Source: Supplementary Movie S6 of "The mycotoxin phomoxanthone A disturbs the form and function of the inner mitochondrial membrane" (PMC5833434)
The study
The authors investigate how phomoxanthone A (PXA), a fungal natural product already known to be toxic to cultured human cancer cells, acts on cells. They test its effects on mitochondria, including calcium handling, membrane potential, respiration and morphology.

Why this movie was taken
It is the wild-type, PXA-treated case in a set of live recordings of mouse embryonic fibroblasts (MEFs); companion movies show a wild-type cell given only the solvent DMSO, and PXA-treated cells lacking OMA1 and YME1L1 or lacking DRP1. The cell stably expresses mito-DsRed (red), a fluorescent protein that localises to the mitochondrial matrix; nothing else is labelled. PXA (10 µM) was added at about t = 0. Single panel, spinning disc confocal, 60x oil objective, excitation 561 nm, cells kept at 37 °C. The printed clock (h:min:s) runs from 0 to about 5 min, with about 51 distinct images, so roughly 6 s apart. Scale bar 11 µm.

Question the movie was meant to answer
Does the shape or arrangement of the mitochondria, as seen by the matrix marker, change after PXA is added to a wild-type cell, and if so how and how soon?

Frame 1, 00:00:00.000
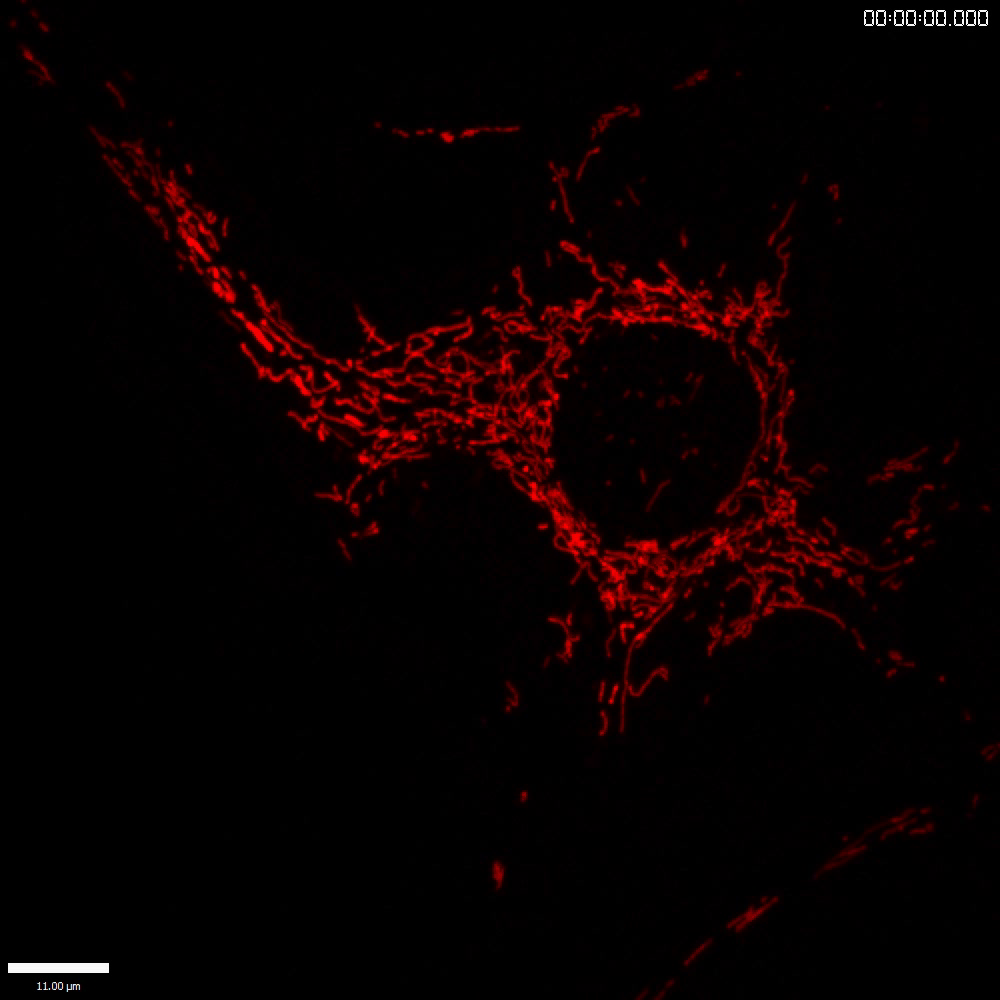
This fibroblast holds its mitochondria as a dynamic population of tubules, and mito-DsRed fills their matrix, so the marker outlines each organelle's inner compartment but reports neither membrane potential nor the outer membrane. From other work, tubule length reflects a balance: mitofusins join outer membranes, OPA1 joins inner membranes and shapes cristae, and DRP1 assembles on the outside to cut tubules. OMA1 and YME1L1 cleave OPA1, and stress-activated OMA1 can shut down inner-membrane fusion when the membrane potential falls. Microtubules spread the tubules through the cell, and ATP production and calcium uptake depend on an intact inner membrane. PXA has just been added, so the test is whether this architecture holds, and whether any change comes at the pace of ordinary fission or faster.

At the start the network looks healthy. Thin, often curved and partly branched tubules, many several micrometres long, crowd around the unlabelled nucleus and run in parallel along a long process, probably following microtubules. Single filaments reach into the thin periphery. A few short pieces lie over or under the nucleus, and shorter rods occur elsewhere, as expected of a mixed resting population; some may be tubules leaving the optical section. Nothing yet shows general swelling or fragmentation, so this serves as the cell's own baseline.

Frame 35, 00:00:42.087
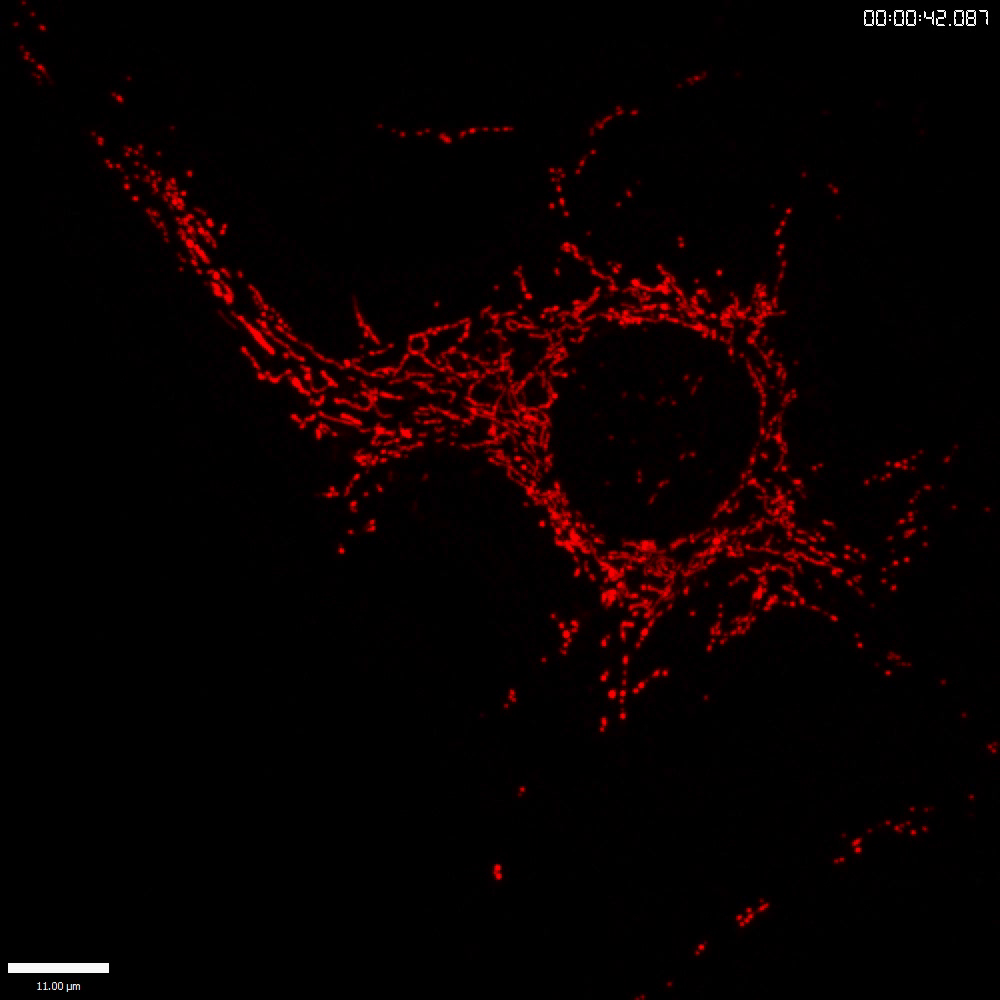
The mitochondrial matrix is breaking up into beads in place, within a minute of PXA addition. The thin peripheral filaments respond first: they are smooth at 6 s, knobbly by 12 s, and by 18–30 s many are rows of round mito-DsRed spots lying along the original tubule's course. Strands in the far periphery, probably of a neighbouring cell, bead on the same schedule. The denser network lags: the rim of the nucleus away from the long process is beading by 30–42 s, while the mitochondria between nucleus and process, and inside the process, are still largely tubular.

Ordinary fission cuts tubules one site at a time; here many sites constrict almost together and the pieces do not move apart. Instead the tip of one long filament below the nucleus draws back by about 1.3 µm as it beads, and a short rod beside it rounds into a single body. This suggests a tubule-wide trigger, probably an abrupt ionic or tension change at the inner membrane that makes the matrix pearl. In neurons, calcium entry constricts the inner compartment this way without DRP1 (PMC5472732). Whether the outer membrane is also severed cannot be told from a matrix marker, and this movie does not itself test DRP1 or OMA1.

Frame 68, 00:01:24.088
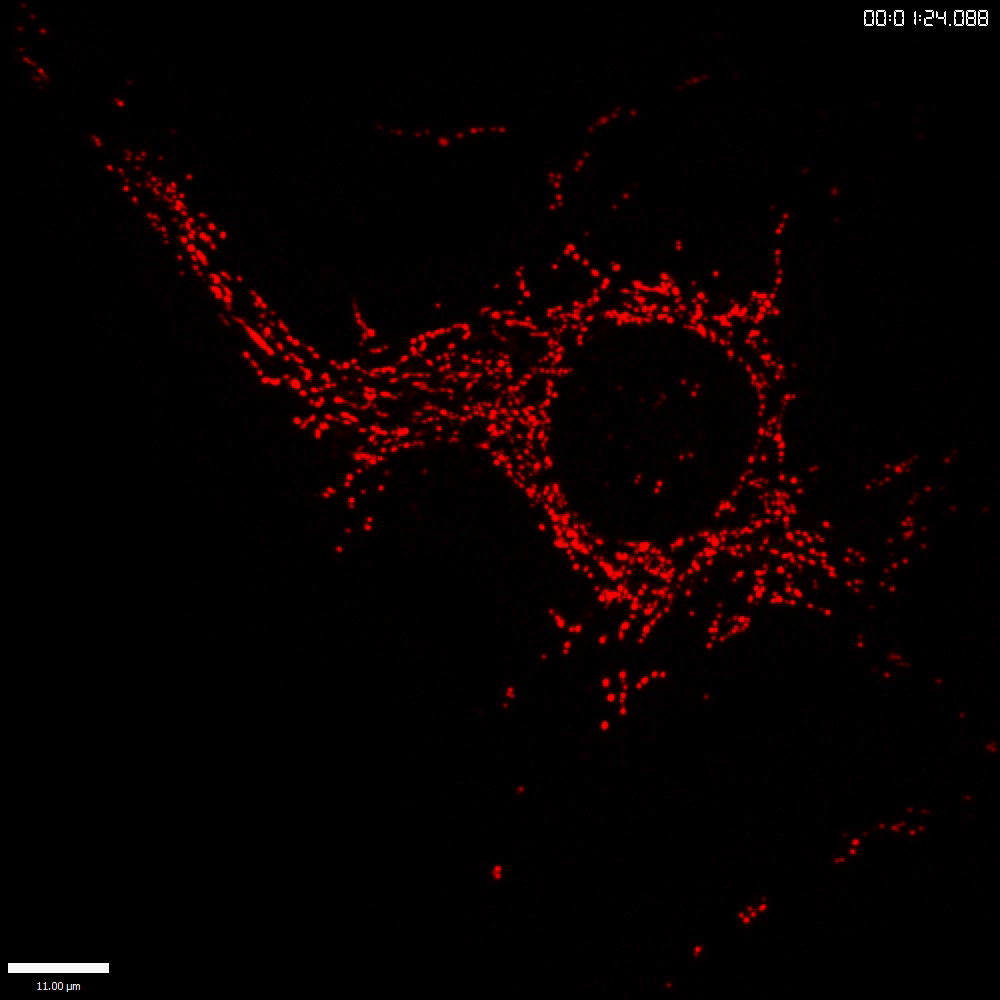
The delayed perinuclear mitochondria now fragment too, so the response has spread through nearly the whole population within about a minute and a half. Between 48 and 60 s the branched tubules beside the nucleus become knobbly and then break into bright mito-DsRed spots. By 66–72 s most are bead chains, and little changes after that. Some rods persist, mainly in the long process, and the thickest of them has already shortened from about 6 to 4.5 µm without beading.

The beads still trace the old architecture: a closed loop near the base of the process becomes a ring of spots. The matrix has probably been drawn out of the narrowing necks into the beads, since the links fade while the beads stay bright, with no obvious general release of the marker. The lag shows that timing differs between regions, perhaps because PXA acts sooner in thin periphery or because the dense, branched network resists pearling. The beads hardly travel, but that is no evidence of arrested transport: in the companion solvent film of what appears to be this same cell, the tubules are similarly stationary on this timescale. Lost ATP or raised calcium could slow motors, but neither is measured here.

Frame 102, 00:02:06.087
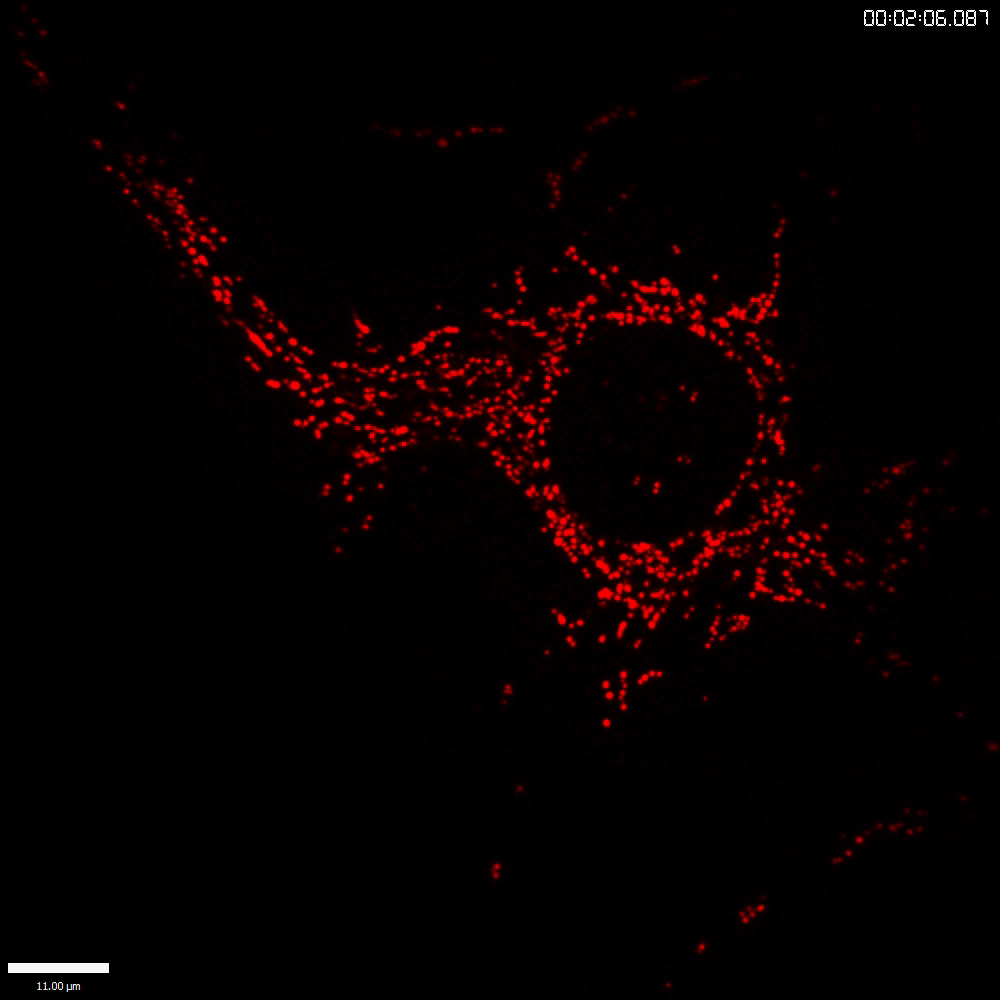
The fragmented state now holds, but it is slowly coarsening: over these 40 s the mitochondria neither rejoin into tubules nor collapse around the nucleus, yet neighbouring beads draw together. At the base of the process a zigzag of touching beads becomes one or two oblong bodies, and below the nucleus a bent string of beads shortens into a single rod-like body. The number of distinct beads in the crowded regions falls by roughly a tenth. Beads that merge this readily were probably still joined by a thin neck of matrix or inner membrane, so not every constriction was a completed cut. Well-separated beads behave differently: isolated peripheral strands largely keep their spacing, and the paired spots over the nucleus stay apart.

Mito-DsRed dims most in the periphery and process. In the companion solvent film of apparently the same cell the field lost only about 5% by this time, against about a quarter here, so bleaching alone is an unlikely cause. Focus change could account for much of it, and some matrix loss cannot be excluded.

Pearling in other cells is often reversible (PMC5472732); no recovery is visible here. PXA's effect probably persists, with inner-membrane fusion possibly impaired, but fusion is not measured.

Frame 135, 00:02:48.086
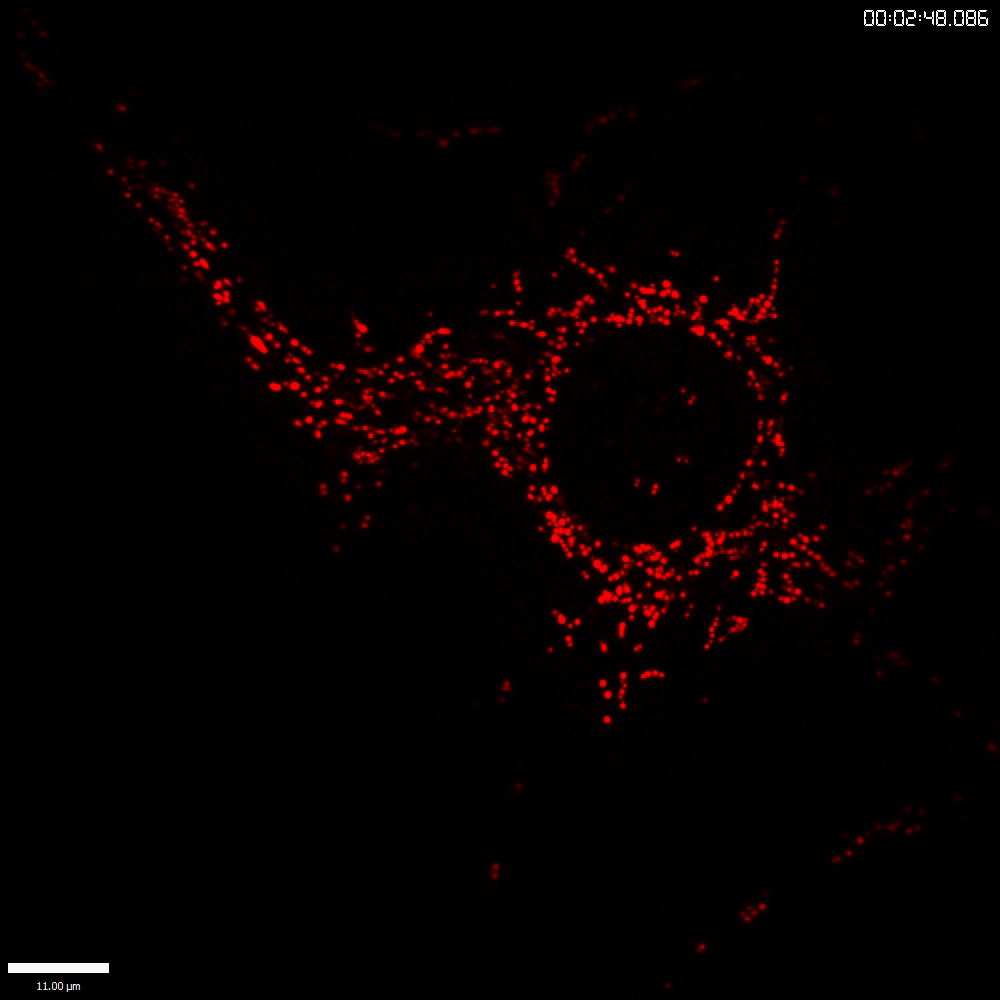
The mitochondria stay fragmented, with slow rounding of the remaining elongated pieces as the main change. The clearest case is the thick rod in the long process, which over about 40 s draws in from nearly 4 to 2.6 µm and thickens from about 0.85 to 1.05 µm without splitting into a row of beads. So the rods that had resisted beading are not stable. Its length falls about as much as its cross-section grows, so its matrix is probably relaxing into a more compact shape at nearly constant volume, by loss of the forces that keep a tubule elongated, rather than swelling; the resolution allows no firmer statement.

Elsewhere, bead chains beside the nucleus and in the periphery keep their order, and the paired spots over the nucleus barely shift. No chain visibly re-forms a tubule. Such stillness is not specific to PXA, because the same network under solvent moves just as little, so it does not show stalled transport. Beads between the nucleus and the process look sparser and many strands dimmer; merging of neighbours and loss of focus could both contribute, so this does not show mitochondrial loss or matrix leakage. Rapid beading has given way to slow remodelling.

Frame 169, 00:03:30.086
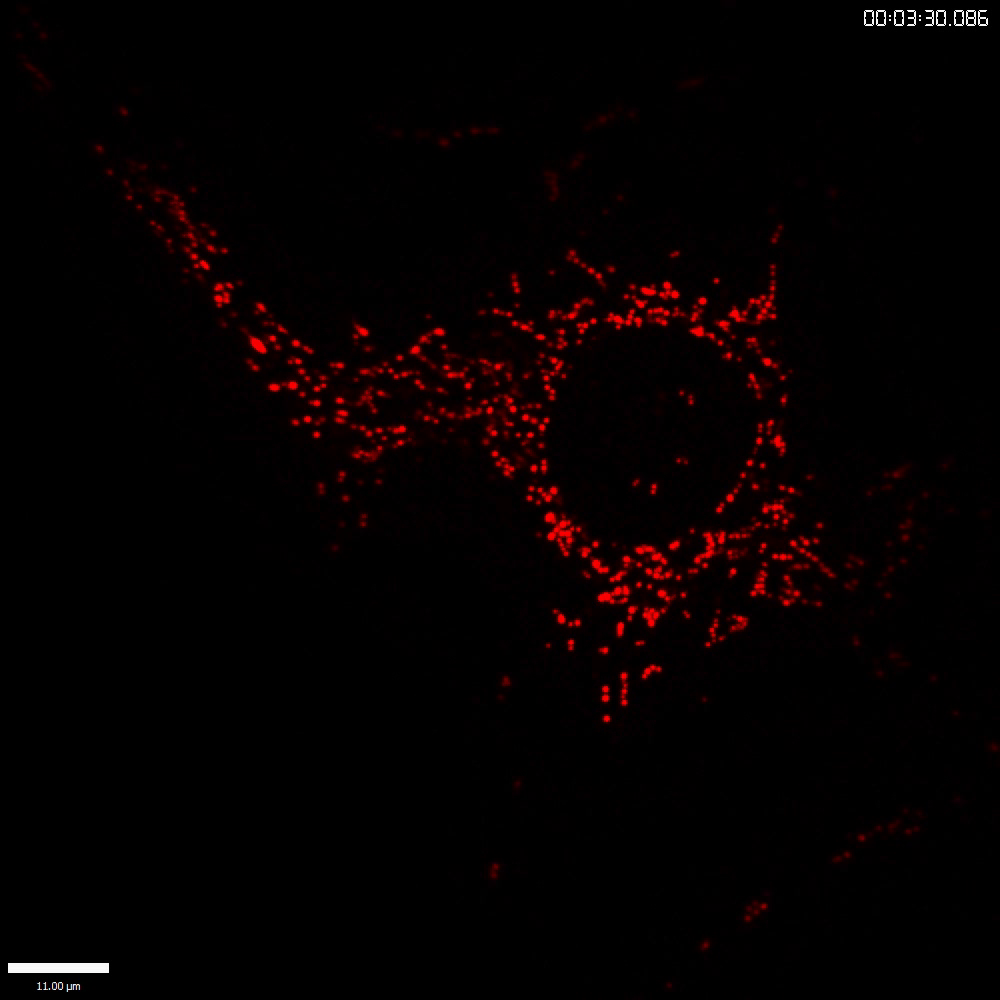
The fragmented state persists at three and a half minutes, with no sign of recovery: the mitochondria neither rebuild tubules nor gather around the nucleus. Bead chains along the nuclear edge keep their order, and the paired spots over the nucleus barely move, so the fragments probably remain tethered to the cytoskeleton or joined by outer membrane that the matrix marker cannot show.

Movement is small and local. Below the nucleus, a short arc of beads bends and draws in slightly, and two beads in a neighbouring chain come closer together. This suggests slack or gentle cytoplasmic drift rather than motor-driven transport, and closer spacing alone does not show fusion. The thick body in the long process shortens only from about 2.6 to 2.3 µm and is still twice as long as wide, so its rounding has slowed.

Mito-DsRed dims further at the base of the process and in the periphery, including the distant strands probably belonging to another cell. The field has lost about 40% of its signal, against about 11% under solvent in apparently the same cell, so bleaching is a minor part unless the illumination differed. Loss of focus probably contributes, since beads at the base of the process also look slightly broader while those below the nucleus stay sharp; matrix leakage is neither shown nor excluded.

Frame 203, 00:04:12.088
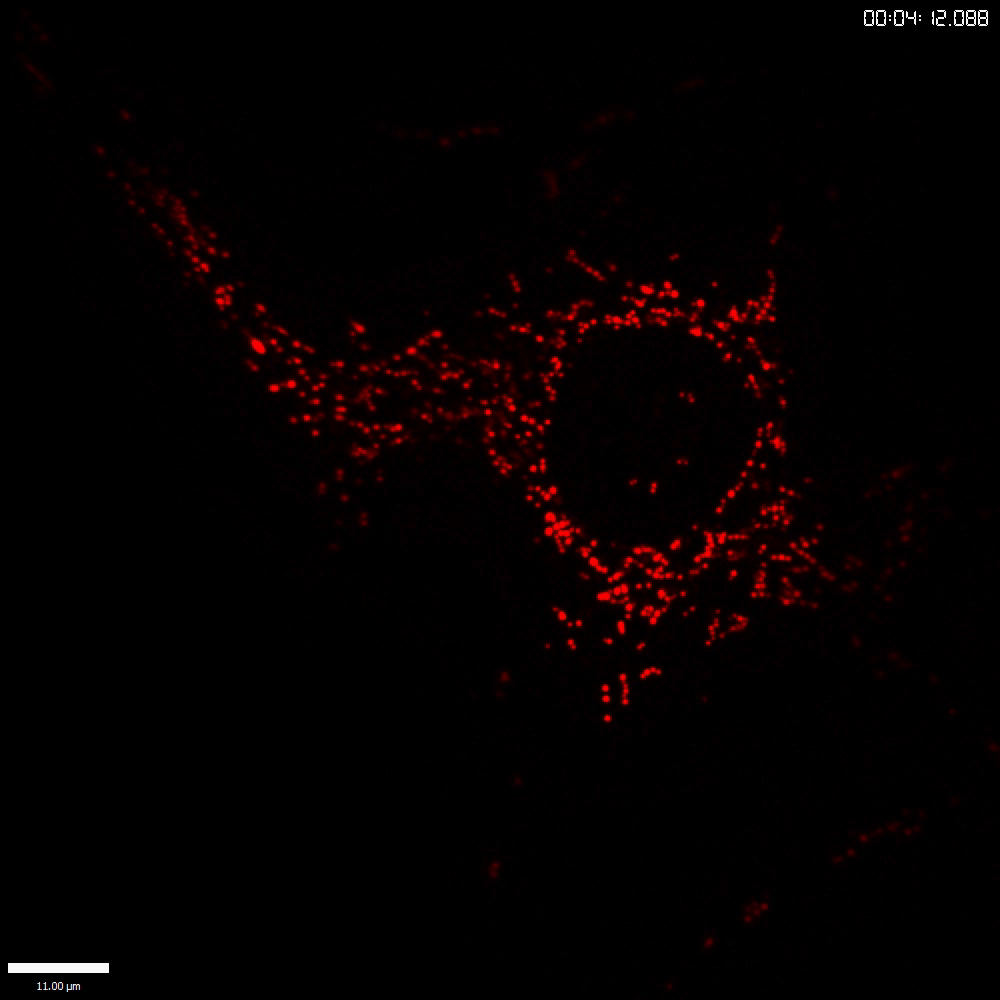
The mitochondria remain in the fragmented state, with no visible recovery. PXA's beading was essentially complete by about 90 s and has now held for more than two and a half minutes. The chain along the nuclear edge keeps its beads in order, the pairs over the nucleus stay together, and one bead below the nucleus shifts by about a micrometre, mostly in the last 12 s. Slow compaction continues underneath the plateau: the thick body in the long process shortens from about 2.3 to 2.0 µm, still clearly oval.

Such a plateau suggests that the matrix has settled into a stable beaded form, while whatever normally restores tubules, probably inner-membrane fusion or ion balance, is not doing so. In untreated HeLa cells and mouse fibroblasts, recordings of under five minutes contained roughly 120–230 fission and fusion events among a few dozen mitochondria per cell (PMC3359327). The absence of any visible rejoining here therefore hints at impaired fusion, although this movie measures no fusion and cannot prove a block.

Mito-DsRed fades further in the process and periphery while the perinuclear beads stay compact and bright. Focus change fits this regional pattern better than bleaching, which is slight in the solvent film; there is still no clear sign of matrix leakage.

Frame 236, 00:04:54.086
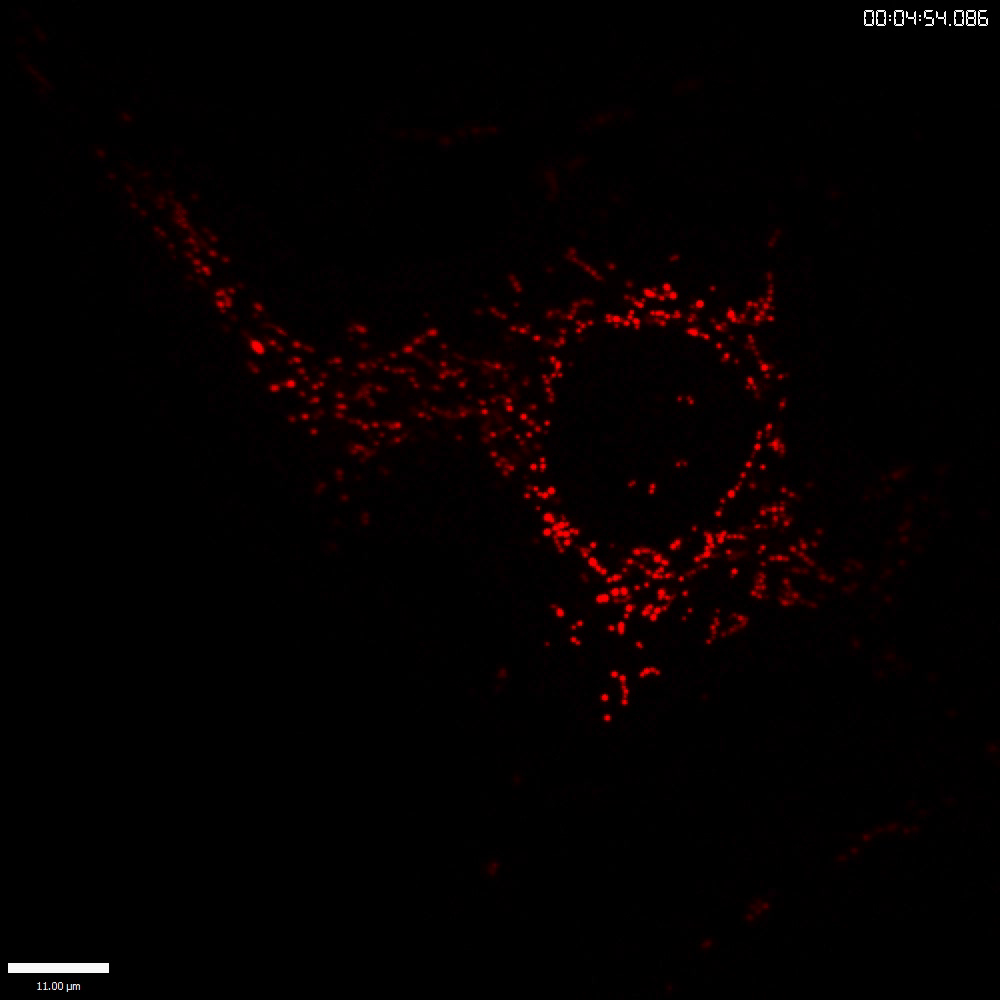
The mitochondria end this interval still fragmented, nearly five minutes after PXA addition, with no clear recovery. The chain along the nuclear edge and the pairs over the nucleus keep their arrangement. Some strands in the process and beside the nucleus look smoother, but they are also dimmer, so focus drift could blur their beads together; this is not good evidence of re-fusion.

Two single beads below the nucleus now move independently. One moves up against a larger rod-like body within the first 6 s, lies against it for about half a minute, then separates again. In the same 6 s step as that separation, another bead leaves its short row and settles beside the top of the neighbouring chain, about 1.8 µm away, while its row-mates hardly move; its brightness matches before and after, so it is probably the same bead. At least some fragments are therefore free, which weakens the idea that all remain joined by outer membrane. A jump of about 0.3 µm per second amid still neighbours suggests motor transport or a tug from a neighbouring organelle, rather than general drift. The touch-and-part episode shows that contact alone did not lead to matrix fusion.

For this cell, PXA's effect is a rapid, near-global beading of the matrix that lasts to the end; its molecular cause needs the knockout comparisons.

